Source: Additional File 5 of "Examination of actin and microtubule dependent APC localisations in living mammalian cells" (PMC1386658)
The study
The authors express human APC, the adenomatous polyposis coli tumour suppressor protein, fused to GFP in COS-7 cells and film where it sits and how it moves in living cells, at 37°C, by widefield fluorescence microscopy (63x oil lens, CCD camera).

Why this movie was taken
It is part of the basic description of full-length GFP-APC on microtubules near the cell periphery, in cells without drug treatment. The only label is GFP-APC; microtubules are not labelled separately and are seen only where GFP-APC decorates them, as puncta and as fainter labelling of their distal segments. Contrast is inverted, so dark means more GFP-APC. There is one panel. The black arrowhead was added by the authors and marks a microtubule to follow. Frames are 5 s apart; the file has 17 frames, so about 80 s in all, with no printed clock. The scale bar is probably 10 µm (value given for the matching figure, not printed in the movie).

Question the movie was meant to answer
How do GFP-APC puncta on a microtubule near the cell edge behave over time, in position and arrangement, and how does this relate to any change in the microtubule's length?

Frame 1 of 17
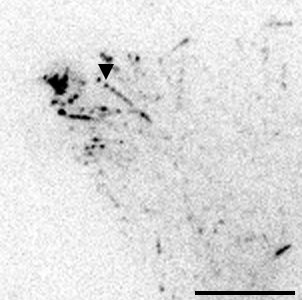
COS-7 cells keep a radial microtubule array whose plus ends reach toward the cell edge, where they alternate between growth and shrinkage. APC is a large scaffold protein. Other work shows that it binds the microtubule lattice through its basic C-terminal region, binds the plus-end protein EB1, and can travel outward by linking to kinesin-2 through KAP3. It can therefore collect on distal segments, and stabilising the microtubules there is one of its proposed roles. The movie asks whether APC puncta keep their positions and spacing on a microtubule, or move and rearrange as it changes length.

At the start, GFP-APC is concentrated on a subset of sites, with one dense accumulation and scattered puncta around it, probably close to the cell margin, although the membrane itself is unlabelled. The marked microtubule carries a distinct punctum at its apparent end, a second just behind it, and fainter, nearly continuous labelling along about 3 µm of straight lattice. That end is probably the plus end. A neighbouring segment bears closely packed puncta in a row, so APC loading differs between microtubules. Where the decoration fades, the polymer probably continues unseen. One frame cannot tell whether any punctum is being transported or any end is growing.

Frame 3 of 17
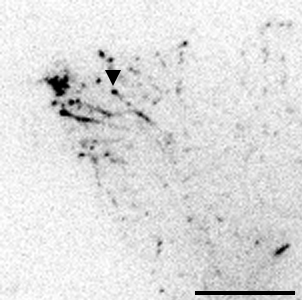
The marked microtubule appears to be shortening, with APC staying at its receding end. The end has drawn back about 1 µm along its own axis toward the cell interior in 10 s, roughly 6 µm/min, with the larger step in the first 5 s. The two puncta that began near the tip are now one denser punctum, close to where the second one sat. The simplest reading is that the end punctum was carried back and joined its neighbour, although loss of the first and fresh loading onto the second would look similar.

The bright patch farther inward, probably on the same microtubule, hardly moved, which favours depolymerisation over the whole polymer sliding back. APC at a tip therefore need not mean growth or stability. EB1 generally leaves shrinking ends, so direct lattice binding or self-association is a likelier tether. Behind the tip the lattice label is now patchy. Nearby, APC decorates other segments as more continuous lines, while the dense accumulation stays put.

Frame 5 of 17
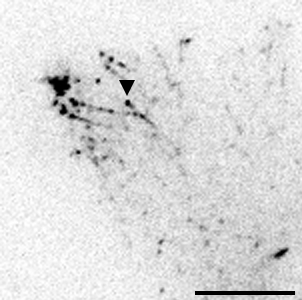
The marked microtubule is still shortening, and its APC punctum rides the receding end. The end moves another 1.7 µm or so inward: about 1.3 µm in the first 5 s (near 16 µm/min), then about 0.5 µm. Shrinkage is therefore uneven, possibly slowing, though one step cannot establish a pause. On its way the punctum reaches a fainter one behind it, briefly looks elongated with a short tail, then becomes compact again. This supports the gathering of lattice-bound APC by a depolymerising end, although exchange with the cytosol could contribute.

The inner patch stays put as the gap to the tip narrows. I treated it as part of the same microtubule, but the neighbouring beaded track now seems to run into it, so it may belong to that track or to an overlap, making it weaker evidence against sliding.

On that neighbouring track, APC has shifted from fairly continuous label to discrete beads, so its distribution rearranges within seconds, while the dense accumulation persists.

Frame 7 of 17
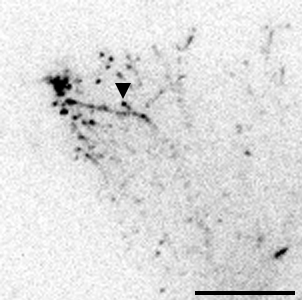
The marked microtubule has stopped shortening, and its end is paused with the APC punctum still attached. The punctum shifts about 0.3 µm and its gap to the inner patch widens from roughly 2.0 to 2.3 µm, but most of the shift is sideways, with only about 0.15 µm along the microtubule toward the cell margin. A small swing or bend explains this better than regrowth, and a rescue is not established. The earlier slowing now looks real. Retained APC might help stabilise the end, but it also rode the end during fast shrinkage, so its presence alone does not set the microtubule's state.

On the neighbouring track, APC has gone from separate beads back to nearly continuous label, so the beading is reversible, probably through movement along the lattice or exchange with cytosolic APC. A track below does the opposite, breaking into puncta. On a distant microtubule, the decorated tip extends about 1 µm, probably by growth, so nearby microtubules behave independently.

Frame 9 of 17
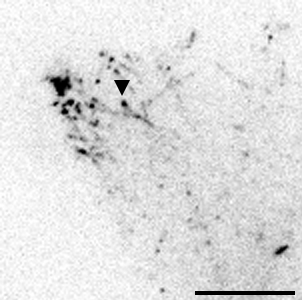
The marked microtubule is paused. Its APC punctum stays in place for the full 10 s, so the small outward shift in my last note was not the start of sustained regrowth. The punctum stretches briefly without losing signal, then becomes compact and about a fifth denser, so the APC there probably keeps rearranging while the end is stationary.

The inner patch has spread into a streak along its microtubule, which makes it an APC cluster that can disperse, and a poorer landmark than I assumed.

The neighbouring track changes most. Its continuous label holds for the first 5 s, then breaks up into separate puncta with only faint lattice label between and behind them. The densest new punctum lies about 2.2 µm inside the former outer end, but a bead already sat within about 0.3 µm of that site 5 s before. Label lost around a bead that stayed put therefore explains it as well as APC swept in by a shrinking end, and puncta also remain at the old outer end. Farther along the margin, another APC punctum moves about 0.75 µm outward and becomes denser within 5 s, then stops, either by transport or on a growing tip.

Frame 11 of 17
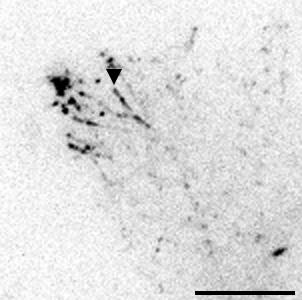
The marked microtubule has been rescued and is growing again. Its decorated end advances about 0.8 µm toward the cell margin in the first 5 s and 0.65 µm in the next, roughly 1.5 µm in all, and this sustained pace near 9 µm/min fits polymer growth better than bending.

The APC cluster unpacks as the end advances. The compact punctum first elongates into two adjoining spots, then becomes a line covering the regrown segment, with its densest part now about 1 µm behind the tip. The end has therefore outrun most of the cluster, probably while APC spread along the new lattice or bound it from the cytosol. Shrinkage gathered APC and growth distributes it, but rescue after the pause does not show that APC caused it.

On the neighbouring track, a dense punctum moves about 1.3 µm inward in 5 s, near 16 µm/min, then nearly stops, which supports depolymerisation there. Below it, APC lengthens into beaded rows extending toward the margin.

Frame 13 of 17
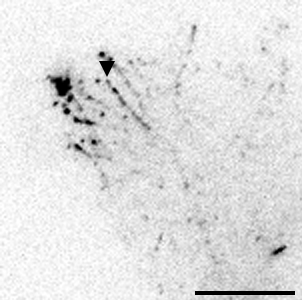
The marked microtubule keeps growing toward the cell margin, though unevenly, and its APC moves outward with it. The decorated end advances about 0.3 µm in the first 5 s, then 0.8 µm, close to its earlier pace.

The densest APC spot near the tip follows, shifting about 1.2 µm outward while staying roughly 1 µm behind the end. My last note implied that the end was leaving the cluster behind; instead the cluster appears to follow. Kinesin-driven movement along the lattice is plausible, but unloading at one site and loading at the next could look the same. A second dense stretch now lies about where the spot began.

APC decorates about 6 µm of lattice, running into the inner patch, whose inner end stays fixed as it fades, so the patch again looks like part of the marked microtubule. The neighbouring track's label has mostly cleared, but the punctum that moved inward on it stays where it stopped, now isolated. It may have been left behind by a shrinking end, although a paused end would look the same.

Nearer the margin, the outermost punctum of a short row nearly doubles its APC, with a faintly decorated lattice behind it. The next punctum keeps its label during most of this gain, so transport along the row and local loading both remain possible.

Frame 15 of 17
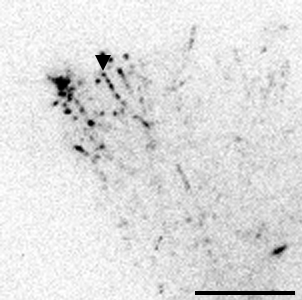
The marked microtubule grows a little more and then stalls, while APC on it breaks up into separate puncta. Its decorated end advances about 0.85 µm in the first 5 s, then holds or slips back by no more than 0.2 µm. The dense spots behind it continue outward after the end stops, by roughly 0.2 to 0.4 µm, so growth alone cannot be carrying them; movement along the lattice is likelier, if these are the same clusters. APC now sits as a row about 0.6 to 1.2 µm apart, including one at the end. Label has cleared between this row and the inner patch, so their continuity is again uncertain.

The beaded row near the dense accumulation stays put for 5 s, then becomes one dense punctum about 1.6 µm inside its former outer end. This resembles APC swept inward by rapid shrinkage.

On the other side, APC forms a dense punctum with a tail about 1.1 µm farther out, along a previously decorated path, suggesting outward transport, although regrowth also fits.

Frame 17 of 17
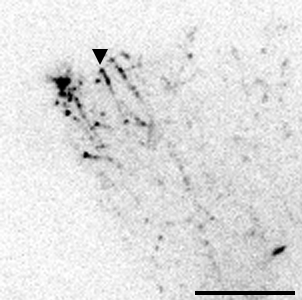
The marked microtubule resumes growing, but slowly, and its APC gathers behind the tip. The decorated end advances about 0.35 µm in the first 5 s and 0.1 µm or less in the next. The separate puncta close up into one dense stretch within about 1.3 µm of the end, while total APC on this outer segment stays constant, so redistribution is likelier than loss and fresh loading. If the clusters are the same, the rear one moved roughly 1.9 µm outward. If it instead dispersed, the next still advanced about 0.8 µm in the last 5 s, while the end hardly moved. Either way, movement along the lattice is supported. My rule that shrinkage gathers and growth distributes APC was too simple: outward movement also gathers it. Faint label persists behind, so polymer probably remains where APC cleared, but it now appears to run beside the inner patch, which may belong to another microtubule.

Near the dense accumulation, the punctum swept inward continues about 0.6 µm farther, trailing faint label toward the cell interior, as expected on a shortening end. A steeper decorated track from the accumulation lengthens across its path, so this is a different microtubule. Below it, the tailed punctum reverses, moving inward about 1 µm, probably on a shortening end. Across the movie, APC positions rearrange with microtubule length but are not dictated by it.

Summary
COS-7 microtubules grow and shrink near the cell edge while GFP-APC binds, moves along and leaves their outer segments. From 0 to 20 s the marked microtubule probably shortened by about 2.7 µm, in uneven steps, and its APC puncta merged into one dense punctum that rode the receding end. From about 20 to 40 s the end was nearly stationary, though the punctum briefly stretched and recompacted. By 50 s the microtubule had been rescued, and it grew at up to about 10 µm/min until 65 s. APC spread along the regrown lattice in several spots, the densest about 1 µm behind the tip and following it. Growth stalled near 70 s, then resumed slowly, and by 80 s APC had gathered into a dense stretch just behind an end about 1.6 µm beyond its starting position. After 65 s the spots moved outward faster than the tip, and from 70 s total APC on that segment stayed constant, so movement along the lattice is likely, perhaps by kinesin-2 or kinesin-1, both linked to peripheral APC in other work (PMC4895226). Neighbouring microtubules changed independently. On one, an APC punctum moved about 1.3 µm inward in 5 s, then stayed where it stopped as the rest of the track's label cleared.

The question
The movie answers this partly. APC puncta do not keep fixed positions or spacing. They merge and move inward with the end during shortening (frames 1 to 5), stay at the paused end (5 to 9), and spread into a line and spots that move outward during regrowth (9 to 13). Rearrangement also continues when length barely changes: by frame 15 the spots separate and move outward past the stall, and by frame 17 they close up behind a slowly growing tip. Length change therefore influences arrangement but does not dictate it. Without a tubulin label, true ends are inferred, 5 s gaps leave punctum identity uncertain, and this one rescue cannot show that APC caused it.

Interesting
1. APC stays on an end that appears to be shortening, where EB1 is lost in reconstituted systems (PMC2761489). Direct lattice binding or self-association may hold it there. I am fairly confident of the retention, less of the tether. Co-imaging tubulin and EB1 with EB1-binding-deficient APC would test it.

2. On the neighbouring track, APC switches between continuous label and beads within 5 to 10 s. Clusters may assemble and disperse on intact lattice, although overlapping or shrinking microtubules could mimic this. Confidence is moderate. Faster two-colour imaging and photobleaching single beads would separate movement from cytosolic exchange.

3. One punctum beside the marked microtubule's path stays within about 0.1 µm for nearly all of the 80 s, even as the marked end regrows past it, and the punctum that stopped on the neighbouring track holds its place for the last 35 s while dimming. Both may have been left by shrinking ends and held by cortex, actin or adhesions. The dense accumulation is less fixed: its outer edge recedes by about 0.7 µm, perhaps with the cell margin, and it may be partly overexpression aggregate. I am confident of the positions, unsure of the cause. Nocodazole, latrunculin, membrane markers and endogenously tagged APC would discriminate.

